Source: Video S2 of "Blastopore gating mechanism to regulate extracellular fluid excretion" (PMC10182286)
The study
The authors use microelectrodes, physical perturbations and imaging in Xenopus laevis embryos to study the fluid in the archenteron (the embryonic gut cavity) and how its release through the blastopore, the opening of that cavity, is controlled.

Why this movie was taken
It is a simple test of the pressure in the archenteron, done before measuring it with electrodes. 1 µm yellow-green fluorescent beads (20 nL, diluted 1/200 in medium with 1% skim milk) were injected into the archenteron of a stage 18 embryo. The archenteron wall was then perforated with a glass needle and the embryo filmed on a fluorescence-capable stereomicroscope with an EM-CCD camera. Single greyscale panel; the beads are the fluorescent label, and no separate label for the embryo's cells is mentioned. A clock in seconds is printed, reading 300 sec in the last frame; its zero point and the frame interval are not stated. No scale bar is visible in the frames checked, and the embryo's orientation is not stated.

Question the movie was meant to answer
What happens to beads in the archenteron once its wall is perforated, and what does this suggest about pressure inside relative to outside?

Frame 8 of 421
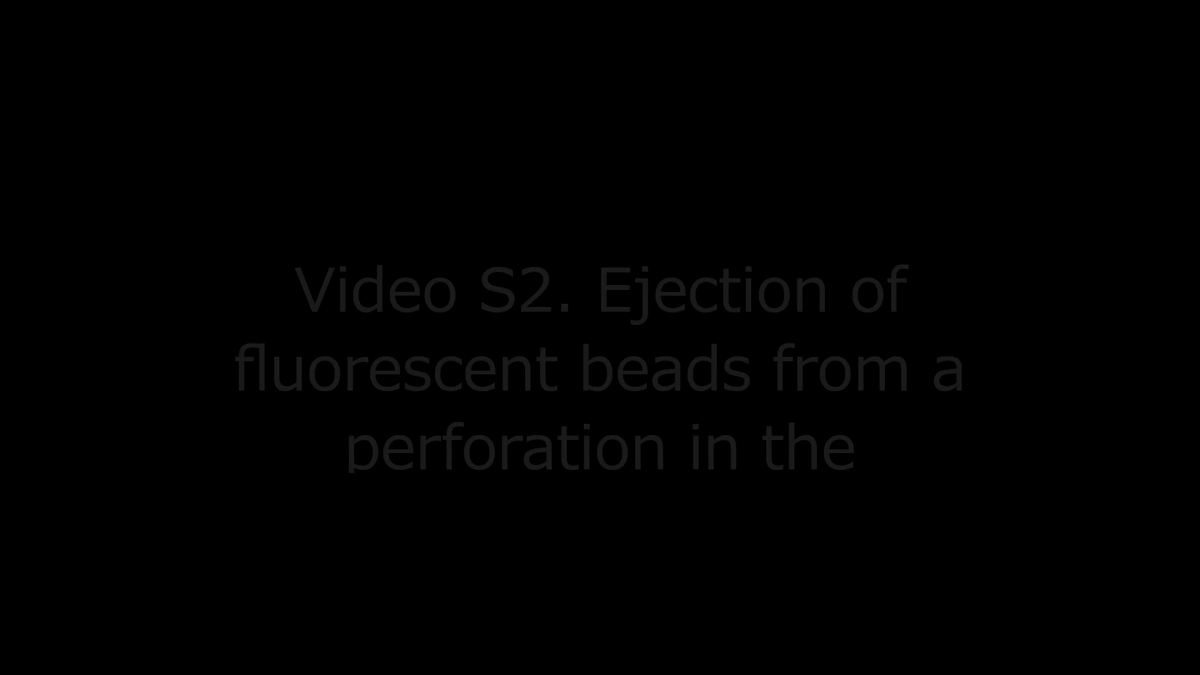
The system is a neurula-stage Xenopus embryo, stage 18, when the neural folds are closing over the back. Inside lies the archenteron, a fluid-filled cavity formed at gastrulation, lined largely by yolky endoderm and opening to the outside through the blastopore, by now very narrow. In embryos like this, epithelial cells joined by tight junctions limit leakage; ion transport into the cavity probably draws water in by osmosis. If the blastopore holds that fluid back, the stretched wall should press on it and keep the lumen above outside pressure.

The experiment opens a second exit with a needle and uses the injected beads to report where the fluid goes. One-micrometre beads diffuse only some tens of micrometres in five minutes, so a fast, directed stream through the hole would mean bulk flow driven by pressure; slow spreading, or none, would argue against a sizeable difference. The 20 nL injection itself adds volume and could raise the pressure, and beads alone give direction, not a value in pascals.

The embryo's state cannot be judged yet: this frame holds only the title card, fading in, whose words announce bead ejection from a perforation but are not themselves evidence of it.

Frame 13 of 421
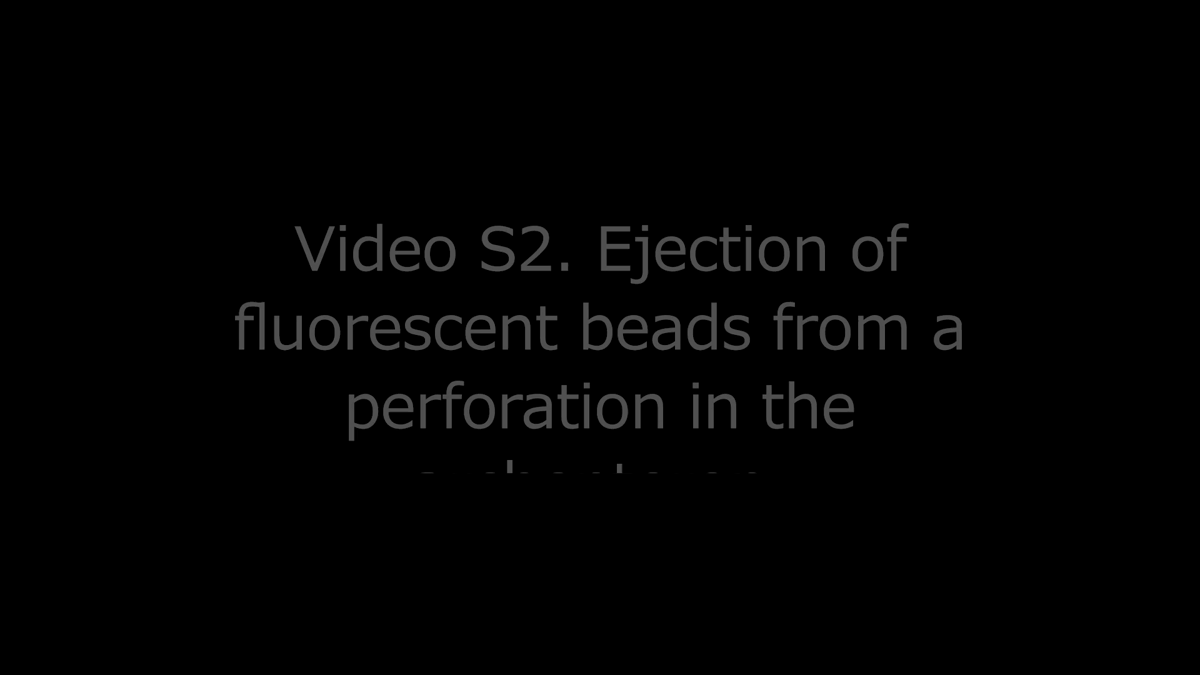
The embryo is still not in view: the title card is only scrolling and brightening, with its next line, apparently "archenteron", starting to appear. Nothing can yet be said about the lumen, its wall or the beads, and no experimental time can be assigned to this interval.

One point will help in reading what follows. To connect the archenteron with the medium, the needle must pierce the whole body wall, from outer ectoderm to inner endoderm, so any outflow would be driven by the pressure difference across all these layers together. If stretched tissue is pushing the fluid, the flow should be fastest at first and fade as the wall relaxes. Fading alone would be ambiguous, though, because *Xenopus* embryonic epithelia are known to contract around wounds within minutes, and yolky cells or debris could also plug the hole.

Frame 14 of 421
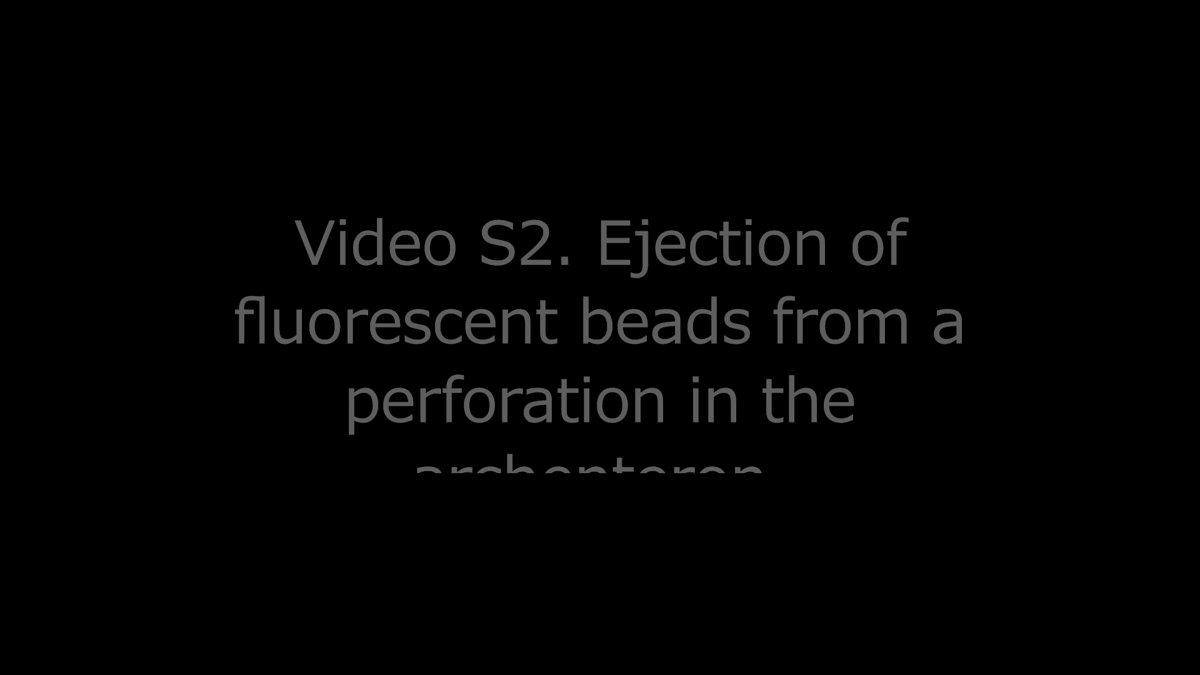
The embryo is still not shown: the title has only brightened and scrolled enough to confirm its last word as "archenteron", so this interval gives no evidence about pressure, flow or the wound.

The card names the archenteron as the source of the beads, and that will need checking once the embryo appears. A neurula's wall also encloses narrow fluid-filled spaces between its tissue layers, and a remnant of the blastocoel may persist beside the gut cavity. If the injection needle left some beads in those spaces, a leak from them could look like outflow from the lumen. A sustained stream would fit the archenteron better, because it is probably by far the largest fluid reservoir at this stage, whereas a brief puff could come from a small pocket or from beads left along the needle track.

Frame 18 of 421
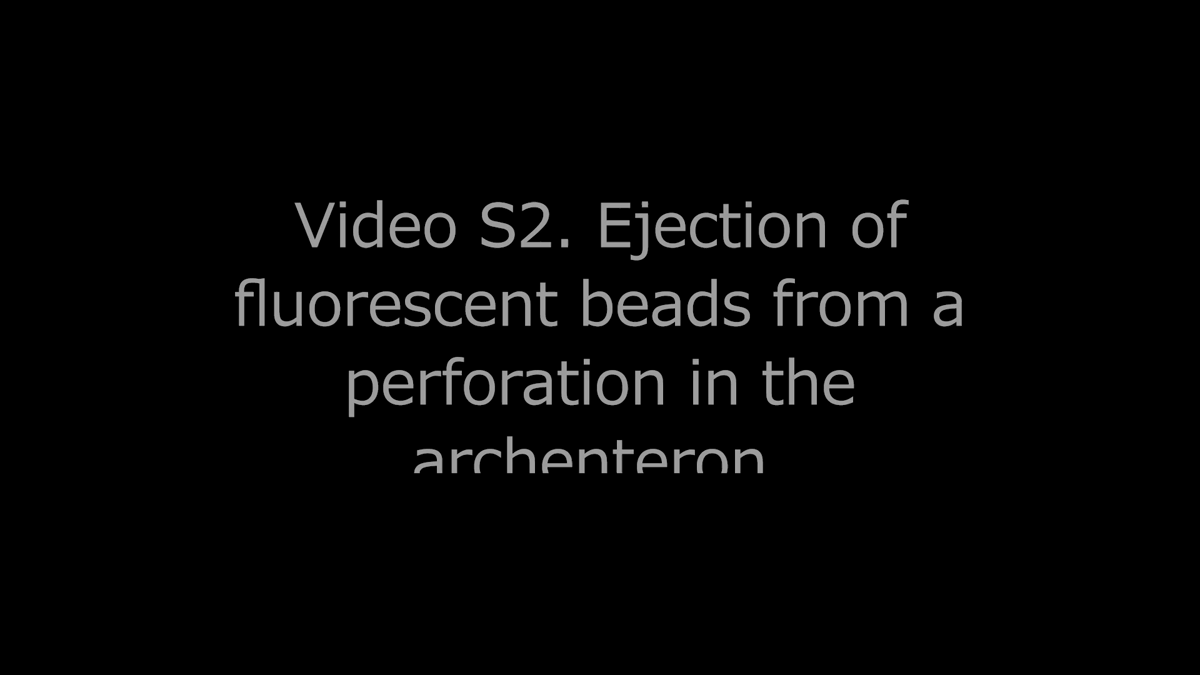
The embryo is still hidden: the title has only brightened and scrolled further, so these frames show nothing about the lumen, its wall or the beads.

Pressure is not the only thing that could move beads in this embryo. In other work on *Xenopus* neurulae, cilia on the gastrocoel roof plate, a patch of the archenteron's roof, drive a leftward flow of a few micrometres per second at about this stage. That flow can stir beads inside the cavity, but it recirculates fluid and should not by itself push a net volume out through a hole. On the outer surface, the skin's multiciliated cells are probably not yet beating strongly at stage 18, so they are unlikely to draw out a jet. A stream that starts at the wound and points away from it would therefore still favour pressure, while slow drifting further away could simply be currents in the medium.

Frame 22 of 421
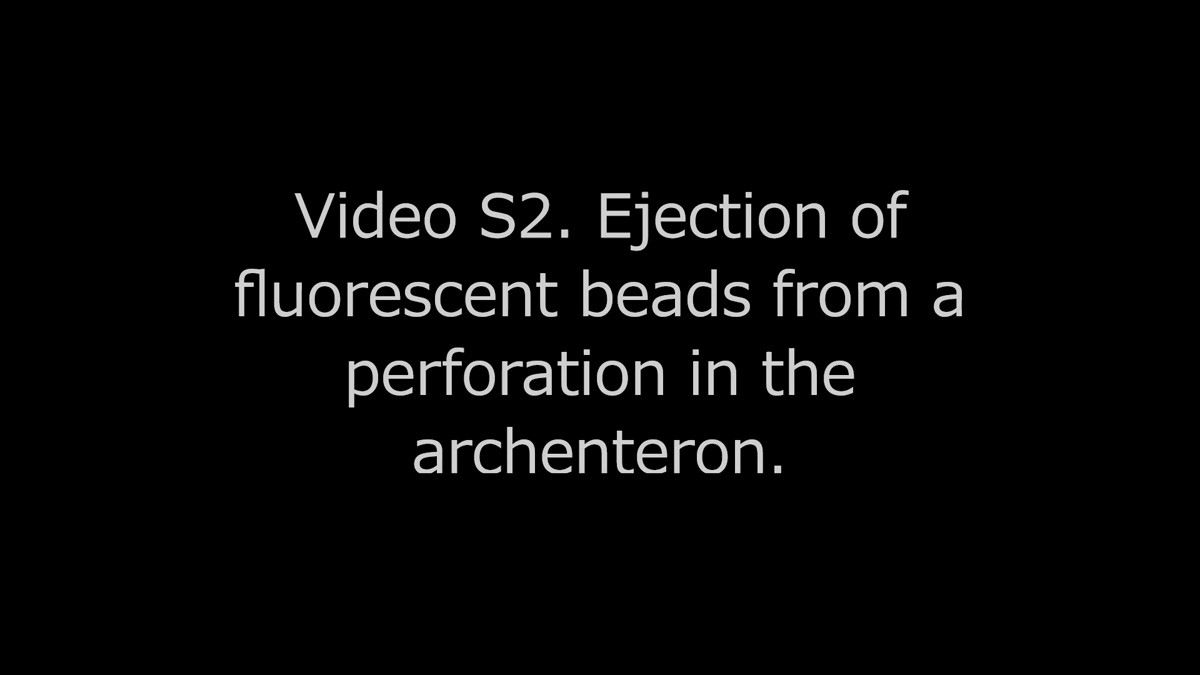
The embryo remains hidden. The title has finished its sentence and brightened further, so the state of the archenteron and its wall is still unknown.

Gravity is one more force to separate from pressure when beads appear. If the beads are polystyrene, as is usual, each would sink only about 10 µm in five minutes, so settling of single beads could not produce a jet. The injected fluid is a different matter: its skim milk may make it slightly denser than the lumen fluid or the medium, and a bead-rich parcel could then sink as a whole through an open hole. Such a plume would follow gravity whichever way the wound faced, whereas fluid pushed out by a pressurised lumen should leave along the axis of the hole, at least close to the wound. Because the embryo's orientation is not stated, that distinction may be only partly testable here.

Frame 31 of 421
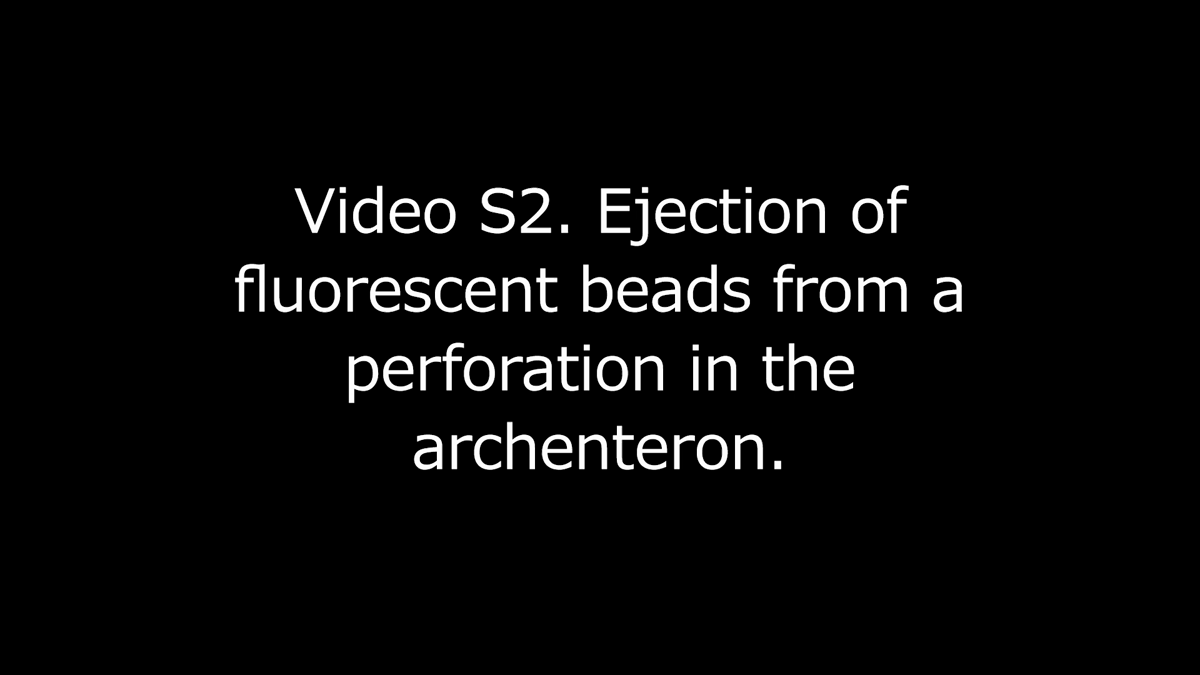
The embryo is still not in view. The title card has only finished brightening and come to rest, so nothing new is known about the lumen, its wall or the beads.

When the embryo appears, its blastopore will be worth watching as well as the wound. If the lumen is pressurised and the blastopore is holding the fluid back, beads should leave through the needle hole while little or none escapes through the natural opening. Beads leaving by both routes would instead suggest that the blastopore was already leaking or had been forced open, possibly by the added 20 nL. Even a clear jet from the wound would show only that the pressure inside exceeded that outside at that moment. It would not separate pressure built up by the embryo's own ion and water transport from pressure added by the injection or by the needle squeezing the body.

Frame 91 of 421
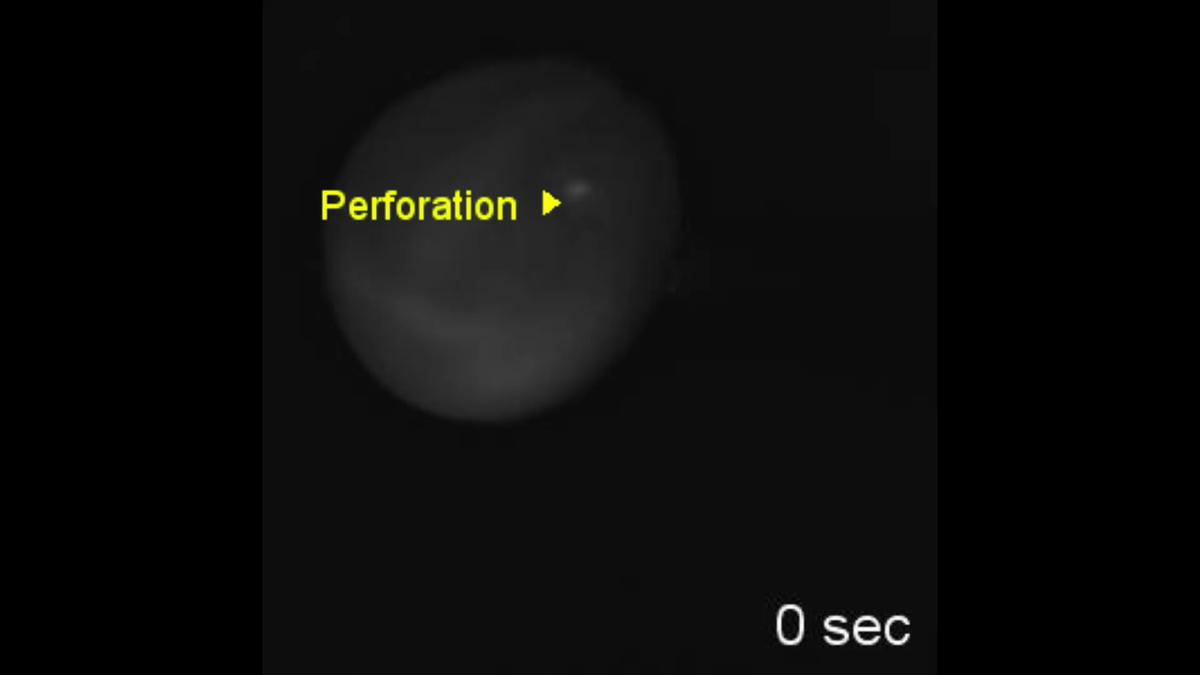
The embryo is now in view at 0 sec, rounded and intact in outline, and its archenteron has not yet released a visible stream of beads. A small patch beside the marked perforation is brighter than the tissue around it, while the medium next to the embryo stays dark. The patch is probably beads gathering in or just outside the hole, the first fluid to leave, but beads seen through a thinned wall or autofluorescent yolk exposed by the needle could look the same. Growth of the patch into the medium would favour outflow.

The rest of the body glows only dimly, more on the side away from the wound. With no separate cell label, this could be yolk autofluorescence or light from beads inside, scattered and partly absorbed by yolk and pigment, so it cannot be used to map the lumen. The blastopore cannot be identified. Since the clock's zero is undefined, the hole may already be open, and any earlier outflow would be missed.

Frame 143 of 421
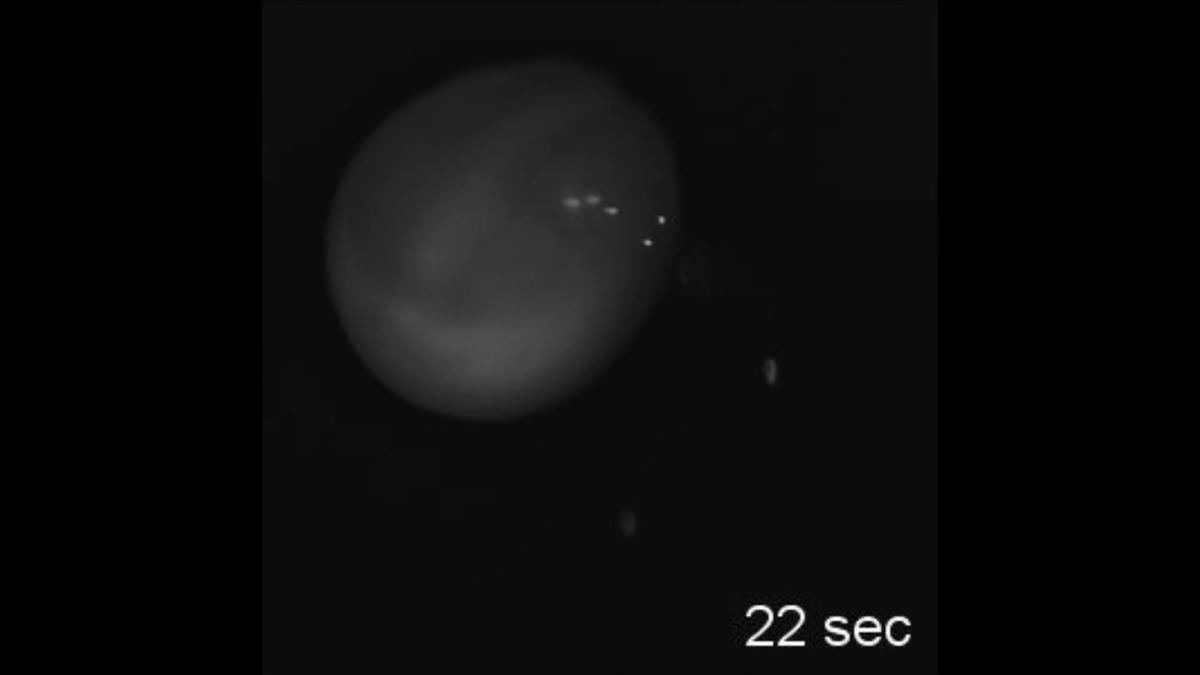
The archenteron is now losing fluid, and the wound delivers beads into the medium one after another. The bright patch at the perforation moves off as a unit and reaches the nearest body edge by about 5 sec, so it was bead-bearing fluid in transit, not exposed yolk. Another bead and a blurred spot are already past the body margin within 1–3 sec, so some release came before the clock started. If the embryo is about 1.3 mm across, the first beads cross the flank at roughly 70–100 µm per second, which rules out diffusion and far exceeds the 2.5 µm per second reported for ciliary flow in the gut roof [PMC3772795]. That favours lumen pressure above outside pressure at the wound.

Successive beads travel more slowly, near 40 µm per second up to 18 sec and about 20 by 22 sec. A relaxing wall would do this, but so could stirring left by the needle dying away in the medium. Beyond the body the beads follow a curved route, so currents carry them there. The outline shrinks by less than 1%. The oblique band across the body brightens while the medium does not, so this is not a simple fade-in; beads shifting inside could light it.

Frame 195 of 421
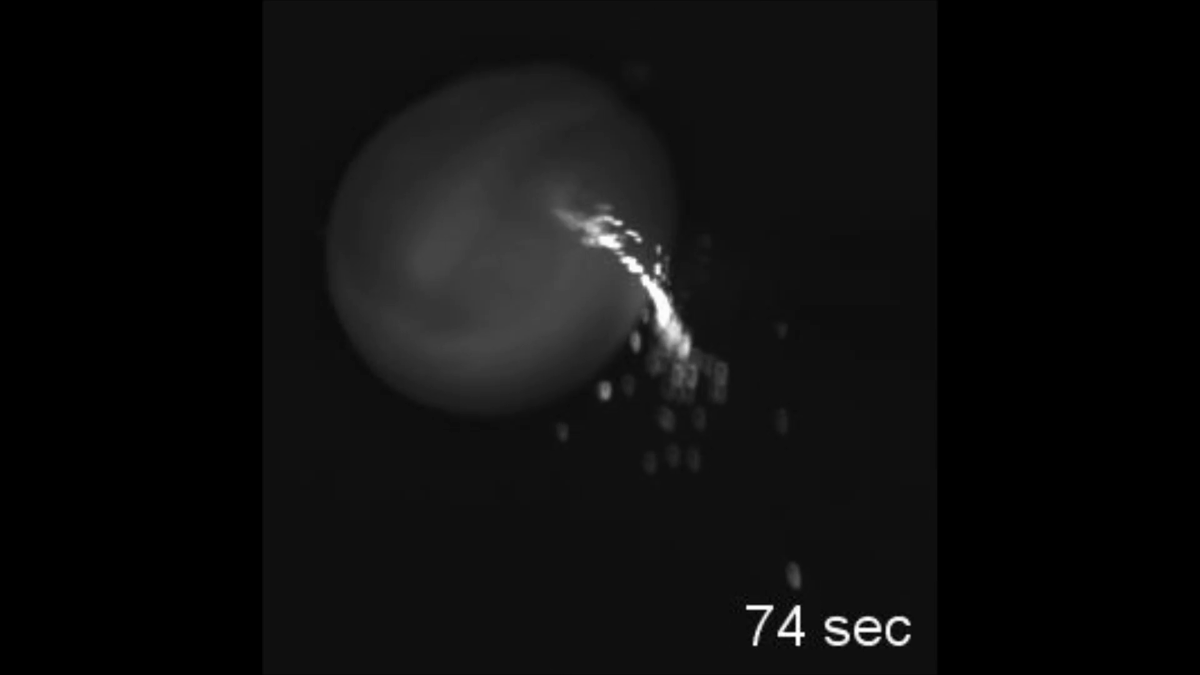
The archenteron almost stops delivering beads, then empties in a burst. By 30–36 sec beads on the flank creep at about 10 µm per second at the assumed embryo size. At about 36 sec a bright clump leaves the hole at some 60 µm per second, slows to 20–30, overtakes the creeping beads, and by 57 sec a dense band runs from the wound over the flank. A plug of yolk or milk giving way could explain this, as could a contraction of the wall; a bead-rich parcel alone would raise bead number but not speed. An isolated bead far from the wound keeps drifting at about 13 µm per second throughout, so the surge comes from the wound and not from a gust in the medium.

Past the body edge beads blur into rings, leaving the focal plane, so sinking of denser milky fluid may help carry them. By 74 sec those near the wound are more separate and flank speed is about 15 µm per second, hinting that the pulse is thinning.

The embryo has meanwhile shortened by about 3% along one axis, and the bright crescent away from the wound has lost over 40% of its signal above background. Both fit a deflating lumen losing beads, although a slight roll of the body could contribute.

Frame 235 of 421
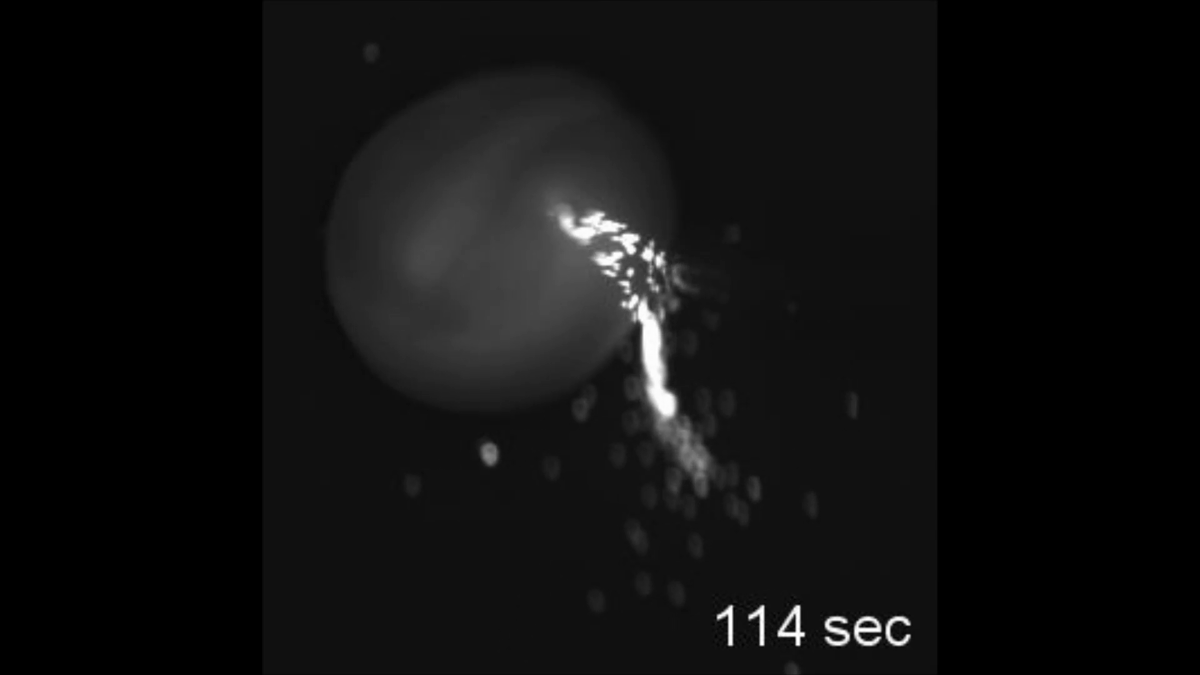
The archenteron is still expelling bead-laden fluid about 40 s after the surge began, so the wound has neither sealed nor emptied its supply. A fresh dense clump appears at the hole by 94 sec and moves onto the flank as more beads follow. The thinning suggested at 74 sec was therefore a lull between parcels, probably because beads and milk are unevenly mixed in the lumen. The supply continues while speed falls: flank beads slow from about 12 to 8 µm per second at the assumed embryo size, as expected if a stretched wall is recoiling and its pressure running down.

Outside, beads near the body edge converge into a narrow cord that lengthens by about 9 µm per second, then blurs and fans out. A pressure jet alone should widen as it slows, so sinking milky fluid probably shapes this part. One bead drifts in from beyond the far side of the embryo at about 22 µm per second, faster than the stream itself, so the medium has strong currents of its own and pressure is best judged at the hole.

The embryo is now about 5% shorter along one axis than at the start, while its width has changed by only 1–2%. That fits partial deflation of the lumen, though the hidden third dimension could have widened.

